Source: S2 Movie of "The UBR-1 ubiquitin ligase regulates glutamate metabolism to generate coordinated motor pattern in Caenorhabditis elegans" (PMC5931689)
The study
The authors study how C. elegans makes its movement pattern, using loss-of-function mutants of UBR-1, an E3 ubiquitin ligase, and of GOT-1 (GOT-1.2), a transaminase acting on aspartate and glutamate. They focus on body bending during reversals (backward crawling).

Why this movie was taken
It compares freely crawling young adults of three genotypes, one after another: Part 1, ubr-1(hp684); Part 2, got-1(hp731); Part 3, the ubr-1(hp684); got-1(hp731) double mutant. There is no wild-type part. The images are grey-scale transmitted light, with no fluorescent marker; one worm is in view on an agar plate. In the paper's behaviour assays, a motorized stage follows the worm, so the background can shift; one-day-old adults are on lightly seeded plates ringed with copper chloride, an aversive stimulus, and recorded at 10 frames per second. Whether this clip used exactly these settings, its playback speed and its scale are not stated. Many file frames are duplicates (1038 frames, about 344 distinct).

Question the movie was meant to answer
How does each genotype move and shape its body during reversals, and do the three differ?

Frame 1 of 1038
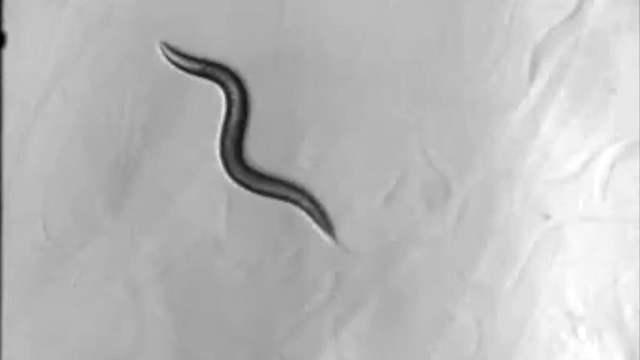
The animal is a young adult *C. elegans*, from its place in the movie presumably the ubr-1(hp684) mutant of Part 1, and its body wall muscles are holding a smooth wave of alternating bends. At each bend, muscle on the inner side is shortened relative to the opposite side. From other work, cholinergic motor neurons excite dorsal and ventral muscle, while GABAergic D-type neurons relax the opposing side. B-type motor neurons, under AVB and PVC, drive forward waves from head to tail. A-type motor neurons, under AVA, AVD and AVE, drive reversals, with waves running from tail to head.

The experiment asks how loss of UBR-1, which marks proteins for degradation, and of GOT-1, which interconverts aspartate and glutamate, alters reversal bending. Because glutamate is both a metabolite and a transmitter, the double mutant tests whether the two genes interact.

The end tapering to a very fine tip is probably the tail, and the paler opposite end the head. At least three bends alternate along the trunk, so this animal can still form opposing bends at this moment. One still cannot show which way the wave travels, so whether the worm is crawling forward or reversing remains open.

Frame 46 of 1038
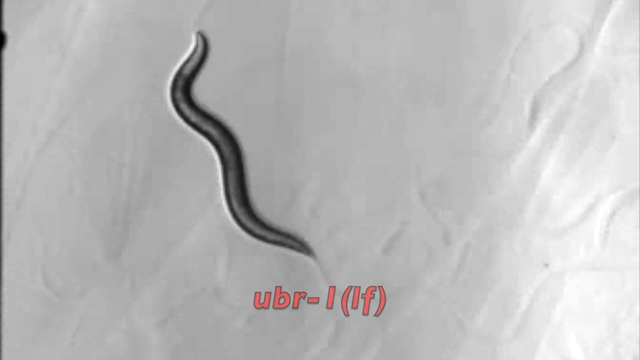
The ubr-1 mutant, now confirmed by the label, is crawling forward, so its B-type motor neurons are probably dominating over the A-type reversal neurons. The paler, blunter end leads, which supports calling it the head, and the fine tail follows, leaving a sinuous groove in the agar. The bends slide back along the body by roughly a sixth of a body length up to about frame 41. The final jump of the background is the stage moving; relative to the plate, the tail has by then stopped gaining ground, so the forward run is stalling.

The head swings to one side, this bend becomes an anterior trunk bend, and the head then starts curving the opposite way. Meanwhile the older bends stay nearly fixed on the plate as the body slides through them, and so shift toward the tail along the body. In other work, stretch-sensitive B-type neurons help pass each bend to the segment behind.

Loss of UBR-1 therefore leaves a working forward wave in this animal, although the mid-body bends become shallower. Reversal bending has not yet been tested here.

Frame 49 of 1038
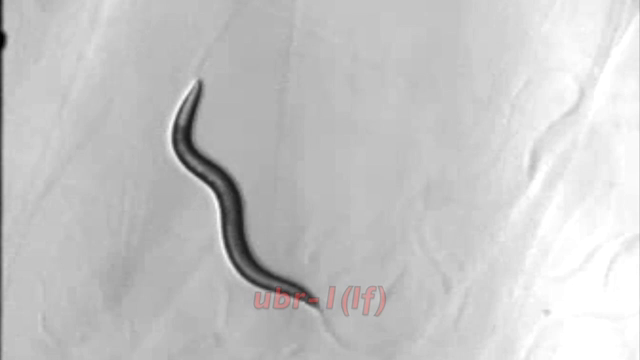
The ubr-1 mutant has stopped advancing and appears to be starting a reversal, so command is probably shifting from AVB and the B-type neurons to AVA and the A-type neurons. Measured against marks on the agar, because the stage is also moving, the tail tip slips back a small fraction of a body length into the groove behind it. The head first straightens out of its small hook and then draws back slightly.

The trunk bends stay almost fixed on the plate as the body begins to slide backward through them, so they start to shift toward the head along the body, opposite to the forward wave. The faint groove ahead of the head was already present, so it does not by itself prove retreat.

The displacement is too small to separate a true reversal from a brief pause. The trunk keeps its alternating bends, apparently inherited from forward crawling, so whether this mutant can make new bends from the tail is still untested.

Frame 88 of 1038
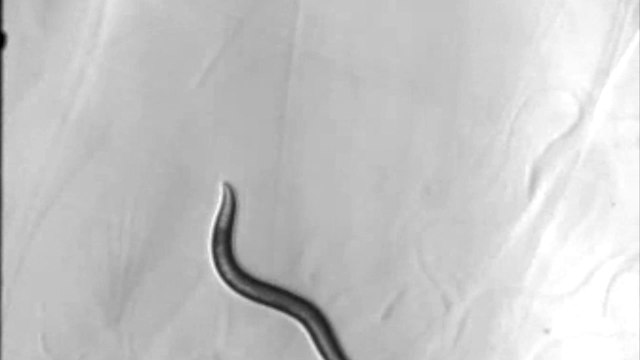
The ubr-1 mutant is now in a sustained reversal, so the slip at frame 49 was the start of backward crawling rather than a pause. The HEAD label confirms the animal's polarity, and the head retreats well beyond the small drift of the plate marks. AVA and the A-type motor neurons are probably now in command.

Bends travel toward the head along the body. The anterior bend runs off the nose, the opposite bend replaces it and hooks the head the other way, and by the end a third bend occupies the neck. That neck bend lay in the posterior trunk at frame 49, and the curve behind it was already near the tail then; both had been made during forward crawling. The A-type circuit therefore carries alternating bends forward here, but so far these are inherited bends, not ones shown to be newly launched.

The tail leaves view for most of the interval, so the posterior body cannot be checked for new bends. Without a wild-type animal, this interval cannot show whether the bends are abnormally shallow.

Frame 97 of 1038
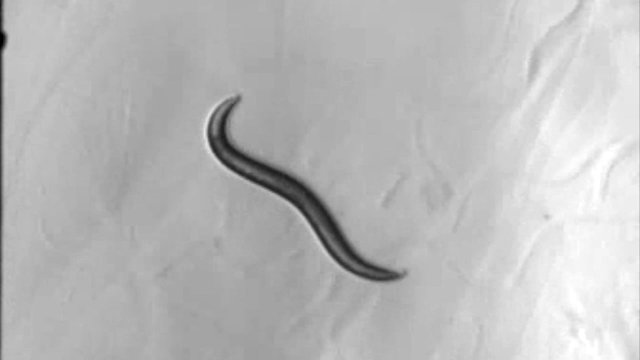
The ubr-1 mutant keeps reversing, and its tail is back in view, so the posterior source of the wave can now be judged. Against marks on the agar, the head retreats and the tail tip pushes into new ground; the larger upward shift of the scene is the stage recentring. The A-type neurons are probably still in command.

The posterior body holds a bend opposite to the mid-trunk one. This bend takes in more of the body as the tail swings further to the same side, so the posterior muscles can still bend the tail during reversal. The older bends stay almost fixed on the plate while the body slides back through them: the small opposite curve at the nose runs off, and the neck bend becomes a hook of the head.

The mid-trunk bend flattens slightly and looks gentle beside the head hook. This could reflect weaker or less well-alternated dorsal and ventral drive in the mid-body, but one partial wave cannot separate that from normal variation.

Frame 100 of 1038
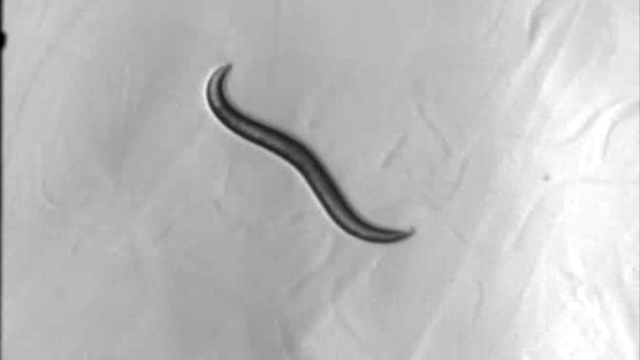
The ubr-1 mutant continues its reversal by one small step, so the A-type neurons are probably still driving the body wall muscle. Relative to marks on the agar, the nose withdraws along the curve of its own hook and the tail tip advances by a similar few percent of body length; most of the apparent upward jump is the stage recentring.

The tail turns slightly further toward the side it was already bending to, so posterior muscle on that side is probably still shortening, extending the newest bend. The head hook and tail bend curve to the same side with the opposite mid-trunk bend between them, so the body holds roughly one full wave. Dorsal and ventral muscle therefore still alternate along this mutant's length.

The mid-trunk bend remains shallower than the head hook but does not clearly flatten further, so this step adds little evidence for progressive loss of mid-body bending.

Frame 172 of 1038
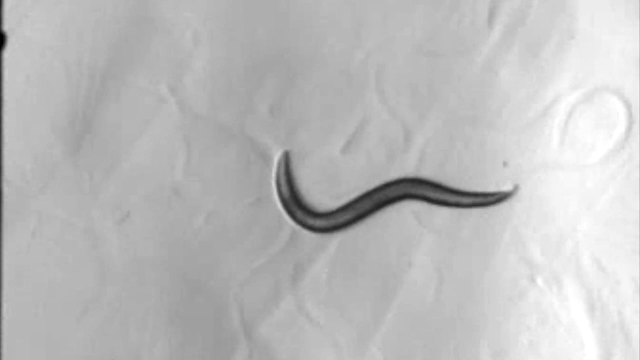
The ubr-1 mutant sustains its reversal for roughly another half body length relative to the plate marks. Its A-type neurons are therefore probably still driving tail-to-head waves. The former mid-trunk bend runs forward through the neck and off the head, and the posterior bend replaces it in the mid-trunk, then the anterior body. Behind it a new opposite bend forms near the tail and reaches the posterior trunk, while the tail begins to curve back again. These bends hold nearly still on the agar, so little of the wave is lost to slip.

The bend that began in the tail deepens as it moves forward, which weakens the earlier suspicion of mid-body flattening. The newer bend behind it is shallower.

The head also swings from side to side partway through, out of step with the arriving trunk bend, so head motor neurons such as SMD or RMD may be acting partly independently. In wild type, tyramine suppresses such swings during touch-evoked reversals; whether ubr-1 loss matters here is unknown.

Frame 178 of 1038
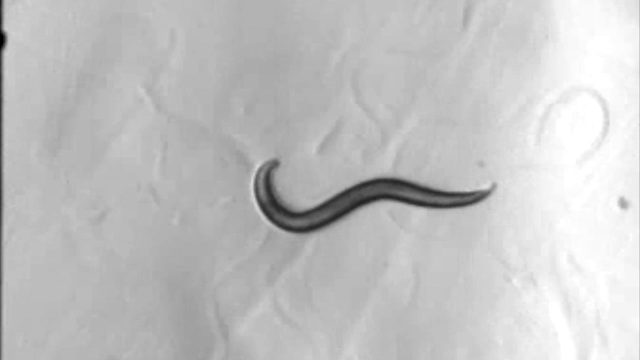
The ubr-1 mutant's head moves while its trunk almost holds still, so head muscle is probably being driven separately from the reversal wave. Against marks on the agar, the trunk bends keep their places and the tail tip edges backward by only about one percent of body length. The A-type neurons may still be active, but this step supplies little propulsion.

The nose curls sharply toward the concave side of the anterior bend, mostly in one early step, then largely holds that posture. Muscle on the inner side of the head has probably shortened, perhaps driven by SMD or RMD neurons. The nose swings away from where it lay instead of sliding back along its own curve, which supports the earlier suggestion of partly independent head bending.

The hook could be another head swing or the prelude to a turn ending the reversal. The posterior trunk bend remains shallow, but with so little travel, its later growth is untested.

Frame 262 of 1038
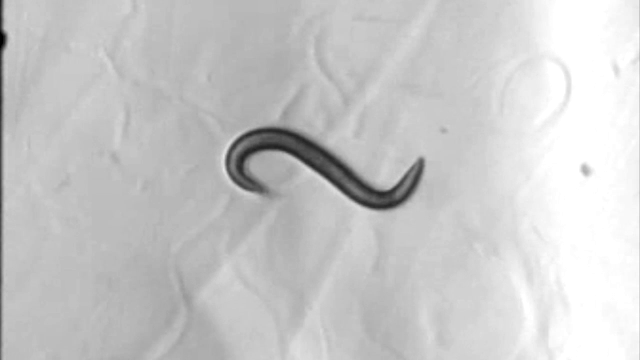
The ubr-1 mutant ends its reversal with an omega turn and returns to forward crawling, so command has probably passed back to AVB and the B-type neurons. The head hook at frame 178 was the prelude to this turn. The head curls until the nose meets the trunk, then runs beside the posterior body, while the tail is already being drawn forward. The head next crosses the tail's path and bends one way, then the other, starting a new forward wave. The deep bend stays nearly fixed on the plate as the body slides through it, ending at the tail. The animal now points roughly opposite to the way it faced when the reversal ended, a turn of about 155°, and a little over 100° away from its first forward course.

In wild type, SMD and RIV help produce such turns, usually ventrally; the side cannot be read here. Because this mutant's anterior muscle makes, and its posterior body follows, so tight a bend, any shallow reversal bending is unlikely to come from general muscle weakness or stiffness, and more likely from how the muscle is driven.

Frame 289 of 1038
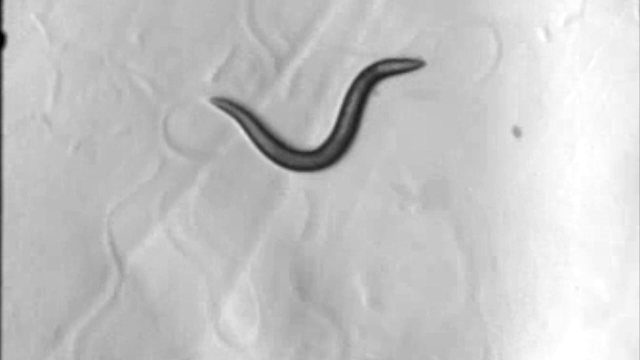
The ubr-1 mutant keeps crawling forward after its omega turn, so AVB and the B-type motor neurons probably remain in command. Measured against marks on the agar, the nose advances about a third of a body length and the tail slides a similar distance around the deep bend left by the turn, exposing its groove, so little propulsion is lost to slip.

The bend that lay just behind the head stays nearly fixed on the plate as the body passes through it, and now occupies the mid-trunk. It stays well curved there, so successive segments are contracting on the same side in sequence. The head meanwhile swings back the opposite way and starts the next bend, while the omega bend runs off the tail.

The forward circuit therefore carries a strong bend into the mid-body of this mutant. This fits the idea that muscle can bend fully when driven, but it does not test reversal bending.

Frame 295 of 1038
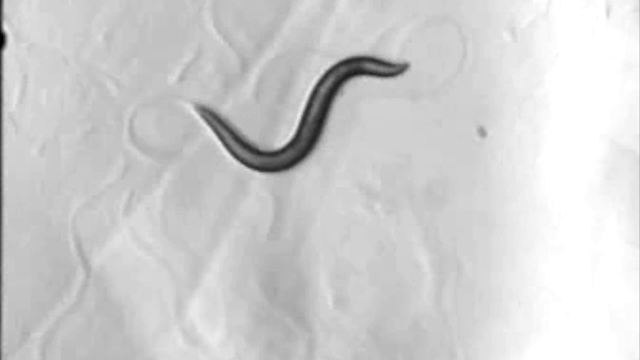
The ubr-1 mutant takes one more small forward step and begins another bend at the nose, so its head circuit is still supplying bends and the B-type motor neurons are probably still passing them back. Measured against the speck on the agar, nose and tail tip each advance by about 6% of body length, while the deep mid-trunk bend stays in place as the body slides through it, with almost no slip.

The anterior bend deepens and takes in more of the neck, so muscle on its inner side is probably still shortening. The nose first follows this bend, then flicks to the opposite side, the side of the mid-trunk bend. This could be the start of the next wave or a brief nose movement driven by head motor neurons such as SMD or RMD. The tail straightens as the last of the omega bend runs off it.

Forward bending thus remains well alternated here; reversal bending is not tested.

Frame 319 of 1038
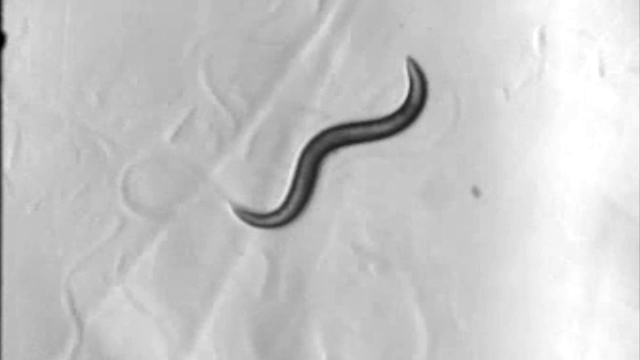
The *ubr-1* mutant continues forward, its head circuit now completing the next bend while the B-type motor neurons probably pass the older ones back. Relative to the speck on the agar, nose and tail each advance by roughly a fifth to a quarter of a body length.

The nose flick at frame 295 was the start of a new wave: its curve spreads through the head and into the neck, then, after a spell with the head nearly straight, the nose curls sharply in the last step. Muscle on the inner side of the head has probably shortened quickly. Nothing retreats, so this hook belongs to forward crawling rather than a reversal.

The former mid-trunk bend keeps its place on the plate and now lies near the tail, still well curved. The bend behind it in time reaches the mid-trunk somewhat shallower than it was in the neck, so bends do not all keep their full depth as they travel. This variation during forward crawling cautions against blaming a single shallow reversal bend on UBR-1 loss.

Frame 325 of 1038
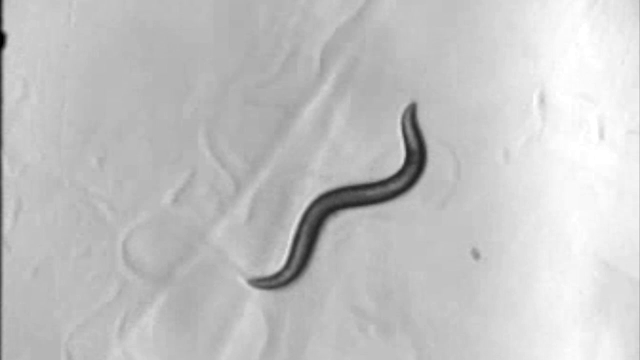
The *ubr-1* mutant keeps crawling forward while its head reverses its bending direction, so the B-type motor neurons are probably still passing trunk bends back as head motor neurons such as SMD or RMD switch sides. Measured against the speck on the agar, the nose and tail tip each advance by roughly 6 to 8% of body length; the larger jump of the scene is the stage recentring.

The sharp hook seen at frame 319 first opens out, and the nose then tips toward the opposite side, that of the mid-trunk bend. Muscle on the formerly inner side of the head has probably relaxed as the other side shortened. The rest of the curve stays on the plate and becomes the neck bend. The mid-trunk bend also holds its place, and the tail flattens as its bend begins to run off.

The flick at frame 295 went on to become a wave, so this may be the next one starting. Forward alternation remains intact; reversal bending is not tested here.

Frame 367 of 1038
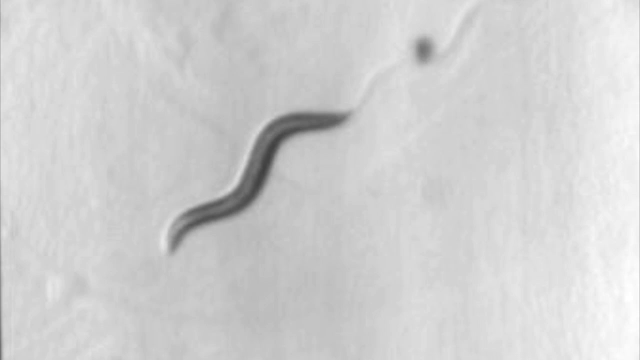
The *ubr-1* mutant stays in forward crawling to the last view of it, its B-type motor neurons probably still passing bends back. The nose tip seen at frame 325 was indeed the start of the next wave: its curve spreads through the head and deepens into a strong anterior bend, after which the nose tips the opposite way. Relative to the speck, the tail advances about 0.3 body length while older bends nearly hold their places on the agar. Part 1 has thus shown one long reversal, an omega turn and well-alternated forward waves, too little to define a reversal defect.

The final frame shows a different plate, so this is presumably the *got-1(hp731)* mutant of Part 2, though no label is visible. Its body wall muscle holds gentle, alternating bends. The finer end, lying at a groove, is probably the tail, but one posture cannot reveal crawling direction, and unstated scale prevents comparing body size.

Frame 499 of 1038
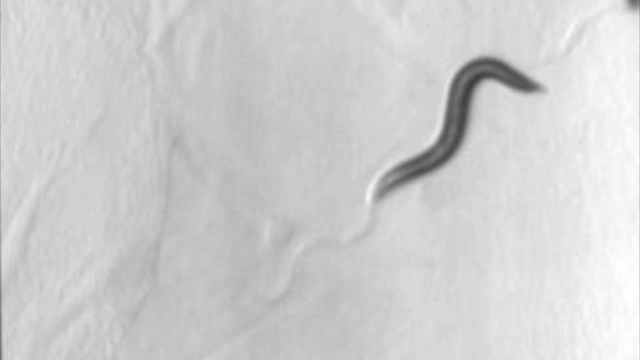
The *got-1.2* mutant, now confirmed by its label, crawls forward, then reverses, so command has probably shifted from AVB and the B-type neurons to AVA and the A-type neurons. The HEAD label confirms the fine end as the tail. Against marks on the agar, the body advances until about frame 445, with side-to-side head swings near the end. The tail is already slipping back by frame 447, so there is hardly a pause. The animal then retreats by about 0.9 body length along its path, exposing a fresh sinuous groove.

By the end the worm lies almost where it did at frame 367, its mid-trunk bend in nearly the same place. The A-type circuit is therefore propagating well-alternated bends with little slip, perhaps helped by the old groove. The posterior bend is clearly deeper than the forward bend there, and the tail turns off its old path, so posterior muscle is probably being driven strongly.

In this first reversal, GOT-1.2 loss leaves body bending visibly strong, but the path differs from the *ubr-1* animal's, and one partial wave cannot establish a genotype difference.

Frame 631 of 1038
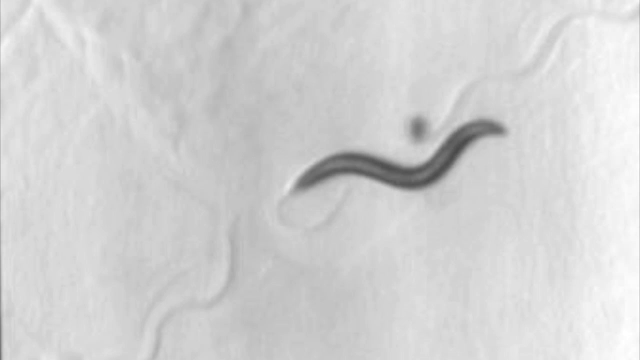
The *got-1.2* mutant keeps reversing, then makes an omega turn and resumes forward crawling, so command has probably passed from AVA and the A-type neurons back to AVB and the B-type neurons. Against the plate speck, its head retreats roughly another 0.6 body length by frame 543. The posterior bend of frame 499 becomes the anterior bend and runs off the head, a new opposite bend reaches the mid-trunk, and another deep one curls the tail. The A-type circuit is therefore launching and passing on successive strong bends, better evidence than the partial wave seen earlier.

The head hooks toward the concave side of the mid-trunk bend and by frame 565 curls onto the body, probably driven by SMD and RIV. The tail has by then been drawn out of its own curved groove, so forward propulsion probably begins while the head is still curling. The head passes beside the tail and leads away roughly opposite to its earlier course.

The *ubr-1* animal also turned this way, so the turn does not separate the genotypes; the posterior bends here look deeper, but one animal each is suggestive only.

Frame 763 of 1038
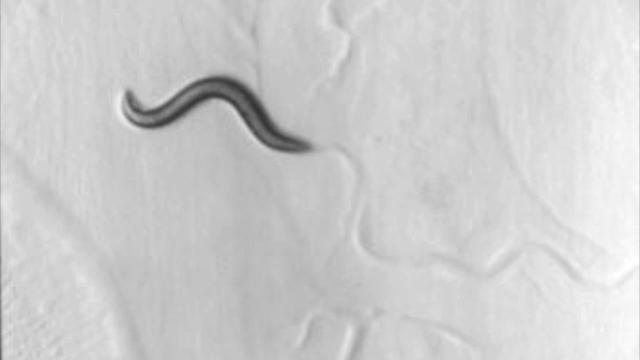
The *got-1.2* mutant continues forward to the last view of it, just before frame 665, advancing roughly 0.4 body length out of its omega-turn groove. A different plate and animal then appear, and the label identifies the *ubr-1; got-1.2* double mutant.

The double mutant is crawling forward, so AVB and the B-type neurons are probably in command. Its broad anterior bend becomes a deep mid-body bend by frame 697, reaches the posterior by frame 719 and runs off the tail by frame 741. This bend nearly holds its place on the agar as the body slides through, leaving a curved groove behind the tail. The HEAD label confirms that the head leads; it swings one way by frame 741 and hooks the other way by frame 763, supplying alternating bends that head motor neurons such as SMD or RMD probably drive.

Losing both genes therefore leaves strong, well-passed forward bends here. The *ubr-1* animal also crawled forward well, so this is not evidence that GOT-1.2 loss restores anything; reversal remains untested in this genotype.

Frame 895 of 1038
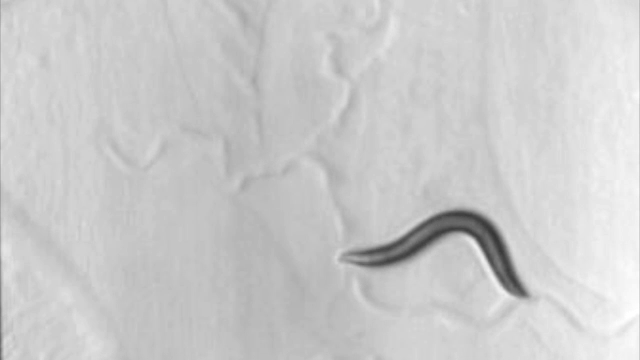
The double mutant has switched to a sustained reversal from about frame 773, so command has probably passed from AVB and the B-type neurons to AVA and the A-type neurons. Against the plate grooves, the head withdraws along its hook by frame 785 and is more than a body length back by frame 895.

The tail makes a sharp new bend by frame 807. This bend reaches the mid-trunk by frame 829 and the head by frame 851, still curved. An opposite bend follows it, then a third fills the mid-trunk by frame 895. The A-type circuit therefore repeatedly launches deep, alternating bends and passes them forward. The first lies within about a body width of the groove left by forward crawling, on the same side, so the groove may have helped form it, although the bend is sharper than the one that made the groove. The tail leaves that track only after about frame 819, and the next two bends form on other ground. Small kinks in the fresh head track suggest added nose movements.

In the *ubr-1* animal, a later reversal bend was shallower. GOT-1.2 loss may restore bending by reducing glutamate production: in other work *ubr-1* mutants have raised glutamate, and *got-1* loss reverses their ivermectin resistance (PMC11961118). This movie measures no glutamate, and one animal per genotype cannot establish suppression.

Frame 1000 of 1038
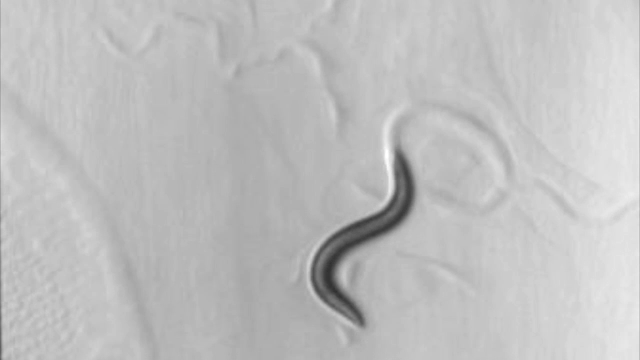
The double mutant ends its reversal and turns into forward crawling, so command has probably passed from AVA and the A-type neurons back to AVB and the B-type neurons. The tail begins to be drawn forward by about frame 905, as the head starts to curl toward the concave side of the mid-trunk bend. The curl is deep by frame 913 and tightest near frame 925, perhaps driven by SMD and RIV, so forward propulsion begins before the turn is complete.

Unlike the other two animals' turns, this one stays open: the nose never meets the trunk in these views. The head then swings the opposite way by frame 947 and back again by frame 983. The turning bend nearly holds its place on the agar as the body slides through it, leaving a rounded groove behind the tail. Two alternating bends follow, both well curved in the trunk.

The animal leaves at roughly a right angle to its earlier orientation. One open turn could be normal variation, and this forward run adds no new evidence about reversal bending.

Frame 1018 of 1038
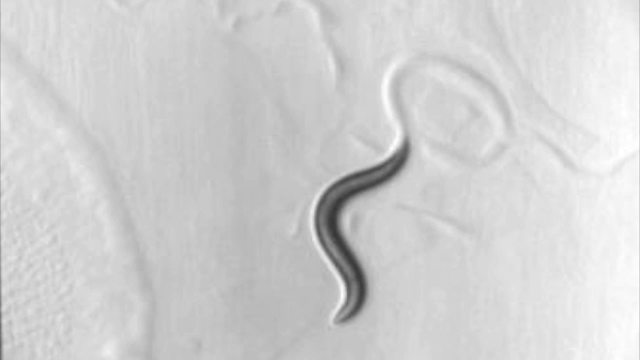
The double mutant keeps crawling forward, so AVB and the B-type motor neurons are probably still in command as its head circuit starts the next bend. Measured against the grooves on the plate, the nose and tail each advance by roughly a fifth of a body length; much of the scene's upward shift is the stage recentring.

The nose first extends the existing anterior bend, then swings across and hooks to the opposite side, and the new curve spreads into the neck. Muscle on that side of the head has probably shortened as the other side relaxed, perhaps under SMD or RMD drive. The older bend nearly holds its place on the agar and comes to lie in the mid-trunk, with little visible loss of depth, while the bend behind it runs off the tail, exposing its groove.

Forward alternation and propagation remain intact without both genes. This does not add to the reversal comparison.

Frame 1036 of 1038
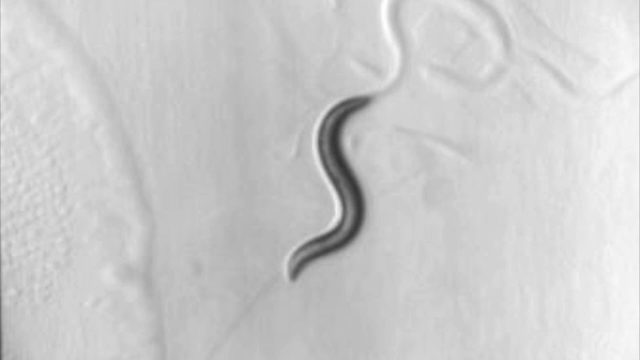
The double mutant is still crawling forward near the end of the movie, so AVB and the B-type motor neurons are probably still passing back the bends its head makes. Against marks on the plate, nose and tail advance by a fifth to a quarter of a body length.

The head bend that began by frame 1018 tightens through frame 1033, then the nose swings to the opposite side by frame 1036. Head muscle has probably switched sides, perhaps under SMD or RMD drive, starting the next bend. The two older bends hold their places on the agar as the body slides through, one shifting from neck to trunk and the other toward the tail, both still well curved.

Across the movie, all three animals make alternating forward waves and can reverse. The *got-1.2* and double mutants' reversal bends look deeper than some of the *ubr-1* animal's. This is compatible with GOT-1.2 loss offsetting UBR-1 loss, but one animal each, without wild type, cannot establish it.

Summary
Each worm crawls by passing alternating dorsal and ventral muscle contractions along its body. From other work, AVB and B-type motor neurons drive head-to-tail waves for forward movement, while AVA and A-type neurons drive tail-to-head waves for reversal; the movie shows only the resulting posture.

The *ubr-1* animal crawls forward to about frame 41, starts reversing by frame 49 and sustains it through frame 172, at first carrying bends inherited from forward crawling and then passing newer, tail-born bends toward the head. It curls its head by frame 178, completes an omega turn by frame 262 and crawls forward until Part 2 begins at about frame 367. The *got-1.2* animal advances to about frame 445, reverses almost at once until about frame 543, omega-turns and crawls forward to its last view just before frame 665. The double mutant crawls forward, reverses from about frame 773 to 897, makes an open turn around frames 905–947, then crawls forward to the end. Throughout, bends nearly hold their place on the agar while bodies slide through them, so little propulsion is lost to slip.

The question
The movie answers partly. All three animals reverse by passing alternating bends from tail to head, but bend depth differs. In the *ubr-1* animal, mid-body curvature is about 25% lower in reversal than in its own forward crawling (root-mean-square 3.8 against 5.1 radians per body length), and the posterior body is flatter still (2.9 against 4.3); one tail-born bend does deepen as it travels. In the *got-1.2* animal the mid-body bends more in reversal (4.8 at frames 493–541, against 3.7 forward) and the posterior body much more (6.2 against 3.2). The double mutant's mid-body is nearly unchanged (4.5 against 4.8) and its posterior bends more (5.6 against 4.2). Stretches with the tail out of view are left out. The paper's S1 movie shows the same contrast: the wild-type animal keeps or deepens its bends in reversal, while another *ubr-1* animal flattens, most at the tail. The *ubr-1* animal's tight omega turn (by 262) argues against general muscle stiffness. The pattern fits *got-1.2* loss restoring reversal bending in *ubr-1*, but with one reversal per animal it is an illustration, not proof.

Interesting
1. The *ubr-1* head swings out of step with the trunk during reversal (frames 100–172), and kinks in the double mutant's head track (by 895) suggest similar movements. In other work, animals lacking tyramine fail to suppress head movements in escape reversals (PMC3614513), so this suppression may be incomplete here and separable from trunk bending. Confidence is moderate for *ubr-1*, low for the double. Head angle could be scored in many reversals, including wild type, with SMD/RMD calcium imaging.

2. The tail is already drawn forward while the head is still curling into the turn, in all three animals (from about 179, 549–553 and 905). The forward circuit may engage before the turn finishes. Confidence is fairly high for the movement, low for the mechanism. Simultaneous AVA, AVB and SMD imaging could test it.

3. The first deep posterior bends of the *got-1.2* (by 499) and double (by 807) reversals form close to bends left in their own forward grooves, whereas the *ubr-1* tail is on new ground by 97. Grooves could therefore help shape reversal bends and confound the comparison. Yet the later bends of both animals form away from the forward track and are still deep, so the groove is unlikely to explain the whole difference. Confidence is moderate. Reversals on fresh and pre-tracked agar could be compared.

